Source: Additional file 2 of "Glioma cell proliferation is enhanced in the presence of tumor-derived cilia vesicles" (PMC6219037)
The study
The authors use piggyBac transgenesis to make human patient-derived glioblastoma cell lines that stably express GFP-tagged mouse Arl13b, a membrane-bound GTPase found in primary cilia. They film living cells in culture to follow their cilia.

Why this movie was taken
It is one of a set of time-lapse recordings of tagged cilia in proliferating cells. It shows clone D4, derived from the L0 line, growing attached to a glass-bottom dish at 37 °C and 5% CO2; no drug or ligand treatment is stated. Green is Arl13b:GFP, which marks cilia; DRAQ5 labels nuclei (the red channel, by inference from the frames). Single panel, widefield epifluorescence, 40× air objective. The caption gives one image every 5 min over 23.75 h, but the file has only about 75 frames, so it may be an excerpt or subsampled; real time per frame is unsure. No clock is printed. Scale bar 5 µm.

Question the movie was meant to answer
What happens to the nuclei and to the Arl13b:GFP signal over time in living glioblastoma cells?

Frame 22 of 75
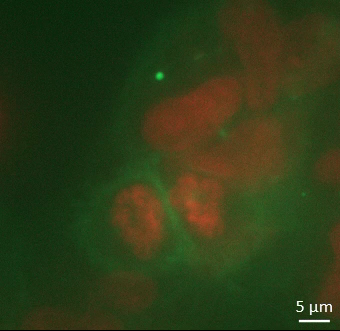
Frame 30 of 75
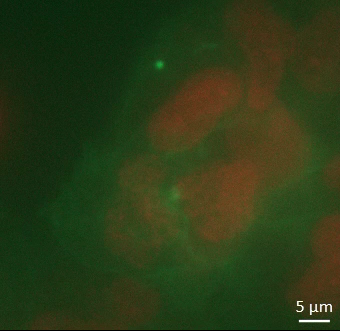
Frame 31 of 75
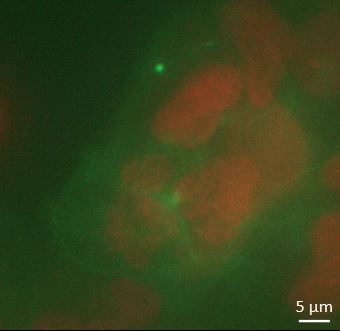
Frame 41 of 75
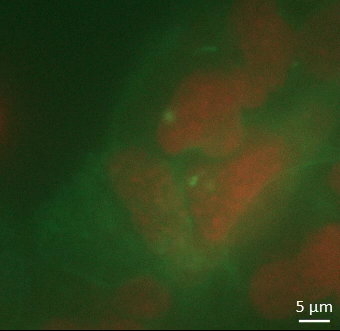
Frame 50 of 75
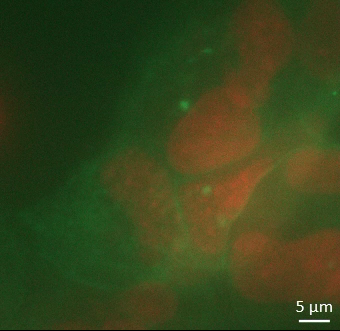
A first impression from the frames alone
Only one daughter keeps an Arl13b spot, traceable from telophase to a cilium-like arc. Seen: a diffuse Arl13b:GFP spot lies in the hollow of one telophase nucleus (frames 22-28). It sits at the sister contact (30-34), is compact by 39-41, is briefly tailed near 45-47, and is joined to a thin arc from about 57-58. The sister shows only a diffuse patch. Known: in other cells the daughter inheriting the older mother centriole often reciliates first, sometimes with retained ciliary membrane. Inference: a pole-associated membrane store marked in telophase may seed the new cilium. If so, the asymmetry would be set before cytokinesis ends.

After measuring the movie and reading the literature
New cilium spot appears just after division
In the one brain-tumour cell division that could be followed, a bright spot of a cilium protein appeared in one of the two new cells within about 15 minutes of chromosome separation and later carried a thin cilium-like thread, while no similar spot was seen in the sister cell in the single focal plane filmed.

This rests on one division, in one of six movies opened, without a centriole marker, an axoneme marker or depth. Those tests cannot be run here.

Within that limit, the spot is real. One daughter acquires an Arl13b:GFP spot almost as soon as the chromosomes part. It is undetectable over the right-hand chromatin at frame 20, faint at 21-22 and 15 times the local noise measure by 23. At the captioned interval this is 10-15 min after anaphase. The nucleus does not come into sharper focus at that moment. The spot starts in the hollow of the telophase nucleus, reaches the sister contact by about frame 27, and is tracked to the end. It shows a 2 um tail at frame 45 and a cilium-like thread of about 8 um from frames 55-56.

Several results narrow the first reading. A second spot, in view before anaphase, drifts over the same daughter nucleus and comes within 15-18 pixels. Frame-to-frame distances favour separate identities at every step from 36 to 55, but two nuclei overlap, so ownership is inferred. The join between spot and thread is weak at frames 56-57 and clear by eye only from 58. 'Only one daughter' holds only for the filmed plane: injected sharp spots of equal brightness were always found in the sister (260 of 260), but the second spot itself faded to noise level when blurred.

The best reading is ordinary early reciliation of one daughter. Retained ciliary membrane is untested and gained no support: no compact spot could be followed at a spindle pole through metaphase. Nor is the bright end known to be the base; in the same clone, the authors' fixed image puts the blob at the tip.

The paper already says that cilia form shortly after mitosis, and its caption says one emerges from one daughter. The figures viewed do not show this division. Sister asynchrony was counted elsewhere, in 92% of 24 filmed divisions. Inheritance of a membrane remnant is reviewed, and Dzip1 returns first to one daughter's centrosome in telophase or early G1. What is left as new is the timing and path of the Arl13b spot in a single tumour-cell division. No other clone D4 movie opened has a division that could be followed. Many divisions filmed in depth with a centriole-age marker would settle it.

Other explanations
1. Sister has an equal spot outside the focal plane: about 35%, compatible with early assembly. For: B dimmed to noise level by blur; sister diffuse patch. Against: sister nucleus is in focus at the key frames and no compact spot is seen in more than 50 frames.
2. Retained ciliary membrane carried through mitosis on one pole (the first reader's store): about 15%. For: asymmetric from its first frame; a green pair beside the prophase nucleus at frame 4 (DoG 11.4 and 9.8), possibly a neighbour's. Against: no compact spot could be followed at a pole through frames 6-20; the recurring cortical patch, e.g. (124,185), is on the other, left side. Signal rises from near zero after anaphase.
3. Midbody or bridge membrane: about 8%. For: A lies at the contact at 26-34. Against: it first appears in the nuclear hollow, apart from the bright contact line.
4. The thread belongs to B or the overlapping neighbour: about 10%. For: two nuclei overlap; junction weak at 56-57. Against: B is 43-57 px away then, and swapping is costly in every step 36-55.
5. A is the enlarged distal tip, not the base or a store: open. For: in clone D4 the authors' fixed image has the blob at the tip and PCM1 at the other end; additional file 12 shows a bulb with tail. Not resolvable here.

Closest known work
Nearest opened: PMC3491994. Same: one sister ciliates first, 92% of 24 live divisions and one ciliated daughter in 88% of 178 fixed pairs. Differs: mouse neural tube, Sstr3-GFP, z-stacks; no telophase spot in the passages read.
PMC8566538 (opened): review of Paridaen 2013 (membrane remnant inherited by one daughter, which reciliates earlier) and Anderson and Stearns 2009. Same: the proposed mechanism. Differs: neural progenitors, centrosome evidence. The originals were searched for, not found and not opened.
PMC4393111 (opened): Dzip1 re-accumulates first at one daughter's centrosome in telophase/early G1, in the heir of the grandmother centriole. Same: timing of asymmetry. Differs: Dzip1, not Arl13b.
PMC7873843 (opened): midbody remnant route in polarised epithelia.
PMC6219037: source.
Left as new: only the Arl13b spot's timing and path in one glioblastoma division.

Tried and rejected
Noise or compression as the source of A: rejected. Nuclear refocusing as the cause of its appearance: not supported. Identity swap with B: disfavoured. First B track jumped to A at frame 42; discarded and redone with A masked. Tracing A back to a pole: failed. Sister spot at two filter scales: only diffuse patches; the injection test covers in-focus spots only. Repeats: none available. Thread growth rate: not given, since tilt and focus alter projected length.

